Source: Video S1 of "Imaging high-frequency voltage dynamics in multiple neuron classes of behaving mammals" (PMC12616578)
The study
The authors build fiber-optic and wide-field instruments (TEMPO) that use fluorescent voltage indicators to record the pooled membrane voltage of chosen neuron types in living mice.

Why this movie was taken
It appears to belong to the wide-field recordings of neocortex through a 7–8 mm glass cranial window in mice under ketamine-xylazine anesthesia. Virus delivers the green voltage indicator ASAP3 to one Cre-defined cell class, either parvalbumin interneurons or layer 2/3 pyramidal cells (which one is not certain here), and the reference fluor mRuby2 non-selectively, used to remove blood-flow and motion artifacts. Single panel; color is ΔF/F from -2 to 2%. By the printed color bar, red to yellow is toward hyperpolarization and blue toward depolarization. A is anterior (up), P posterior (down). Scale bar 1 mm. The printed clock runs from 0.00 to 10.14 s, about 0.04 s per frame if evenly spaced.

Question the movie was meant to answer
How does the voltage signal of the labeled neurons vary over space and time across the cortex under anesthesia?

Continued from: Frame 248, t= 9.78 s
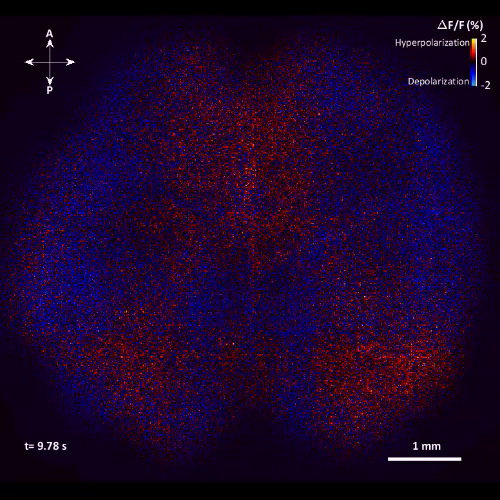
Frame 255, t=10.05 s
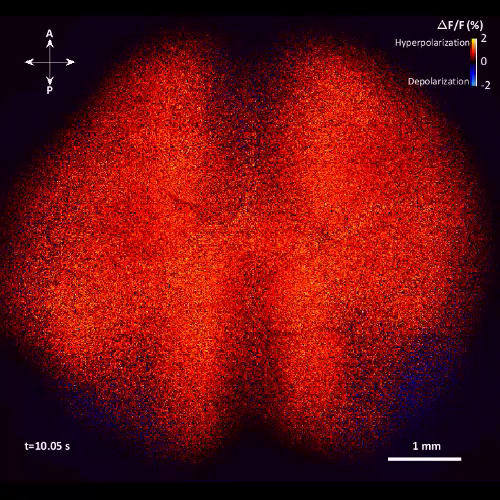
The cortex gathers its weak activity into a shared Up-like state, then drops into one of the most widespread, though not deepest, Down-like states of the movie. Lateral neurons had stayed depolarized since the aborted beat, and the labeled neurons of probable retrosplenial cortex now join and soon exceed them, in paired bands that strengthen from 9.87 to 9.93 s. Small far lateral patches first turn toward hyperpolarization at 9.93 s. By 9.99 s anterolateral and medial cortex has flipped in both hemispheres, and the hyperpolarization then deepens almost everywhere together by 10.05 s. Frontal midline and posterolateral, probably visual, cortex lag, the latter clearly in one hemisphere. Those posterolateral patches were also among the last to depolarize, again suggesting silencing in order of recruitment.

So the low amplitude at 9.78 s was a pause between synchronized states, not lasting decline. This Down state comes 0.69 s after the one at 9.36 s, so the lateral rhythm lost part of a turn here. Near-simultaneous deepening across millimeters probably reflects shared loss of thalamic or long-range excitation, with local adaptation and inhibition adding to it.

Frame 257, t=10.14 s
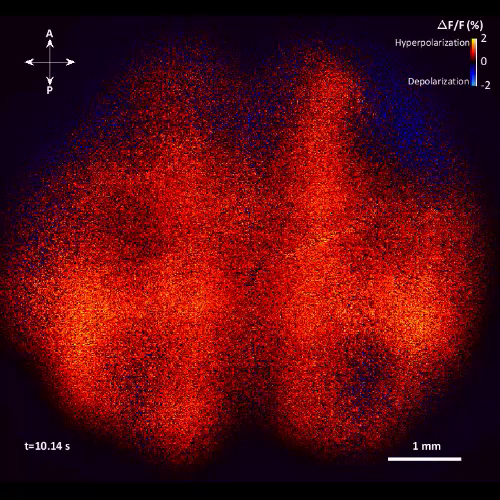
The cortex starts another Up-like state at its frontolateral margins while the Down-like state is still reaching posterior cortex, so the movie ends with different areas in different phases. The labeled neurons there lose most of their hyperpolarization by 10.11 s and are depolarized by 10.14 s, clearly in one hemisphere and weakly in the other. They recover only about 0.15 s after silencing, probably through early return of thalamic drive or local excitability. Paired parietal-somatosensory patches also weaken in place, one side more than the other, while the medial bands stay hyperpolarized.

Posterolateral patches, perhaps auditory or lateral visual cortex, instead deepen to the strongest hyperpolarization in view. The depolarized posterior margin flips behind them, leaving a small, probably visual, patch near baseline in one hemisphere. So the Down state at 10.05 s was shared but never uniform: common drive aligns the areas, while each circuit enters and leaves silence on its own timing. Whether this restart captures posterior cortex is not recorded.

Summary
The dorsal neocortex alternates between depolarized, Up-like and hyperpolarized, Down-like states. ASAP3 reports these as the pooled, largely subthreshold voltage of one neuron class. Recurrent and thalamic excitation probably build each Up state, and adaptation and inhibition probably end it. Frontolateral cortex keeps a steady beat almost throughout, with a Down state about every 0.45 s (2.3 Hz) and weak or skipped turns only near 1.6 and 9.75 s. Posteromedial cortex, probably retrosplenial, is slower and less regular: its Down states come 0.46-1 s apart. Its lag behind lateral cortex grows from 0.10 s to 0.28 s between 2.6 and 4.1 s; it then misses a turn and both silence almost together (4.89 s). Similar slips precede the shared Down states at 7.14 and 7.89 s. From about 2.7 to 7.3 s most Up states start anterolaterally, run posteriorly at about 15-40 mm/s, and reach paired, probably visual, patches last (2.91, 3.36, 5.07, 5.55, 6.39, 7.26 s). Medial territories often flip in place, which suggests long-range or thalamic drive as well as local spread. Posterior Down states are strong only between about 1.9 and 7.3 s. After a low-amplitude pause (9.78 s), a widespread Down state arrived at 10.05 s, and frontolateral cortex was already restarting at 10.14 s.

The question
The movie answers this largely. It shows clearly that the labeled neurons' voltage varies in organized, mostly bilateral patterns that reverse within 0.1-0.3 s. Neighboring territories can hold opposite states, as at 5.31 s, when frontolateral cortex is hyperpolarized and posterior cortex depolarized. At other times most of the cortex shares one state, as at 4.89 and 6.15 s. The sequences at 2.79-2.91, 3.30-3.36 and 7.14-7.26 s show posterior spread best. Another recording from the same study shows depolarization passing from somatosensory-motor into visual cortex, and somatosensory-to-visual waves are a known motif in barbiturate-anesthetized mice [PMC5401891]. Delta activity near 2 Hz is known under ketamine-xylazine [PMC4315041], and a 1-3 Hz posteromedial rhythm under ketamine [PMC8686110]. The movie cannot show which neuron class is reporting, whether thalamus or cortex drives the pattern, exact area identities, or spiking. It covers one animal for ten seconds, and vascular residue remains locally.

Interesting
1. Posterior recruitment can fail. Around 1.92-1.98 and 5.94-6.03 s, lateral depolarization stopped at nearly the same posterior border while posterior cortex stayed hyperpolarized, and a global Down state followed. Posterior circuits may have been refractory, or thalamic drive too weak. I am confident of the failures but not of their cause. Test: stimulate lateral cortex optogenetically at different delays after a posterior Up state.

2. Medial cortex sometimes changes ahead of the contiguous front. At 7.20 s a midline territory had lost much of its hyperpolarization while still surrounded by silenced tissue. Long-range or thalamic input could do this; I am moderately sure, since sinus-related signal could contribute. Test: silence thalamic or corticocortical inputs, and check the mRuby2 channel there.

3. The same hemisphere usually leads the frontolateral restart, by about 0.02 s on average and in 16 of 20 restarts; at 7.14 s the two matched. The average is shorter than the frame interval, so it rests on interpolation. Callosal recruitment could produce the catch-up; unequal baselines or optical access could mimic part of a lead. I am fairly sure of the asymmetry and unsure of its cause. Test: measure onset lags at higher frame rate over many animals, before and after callosal silencing.

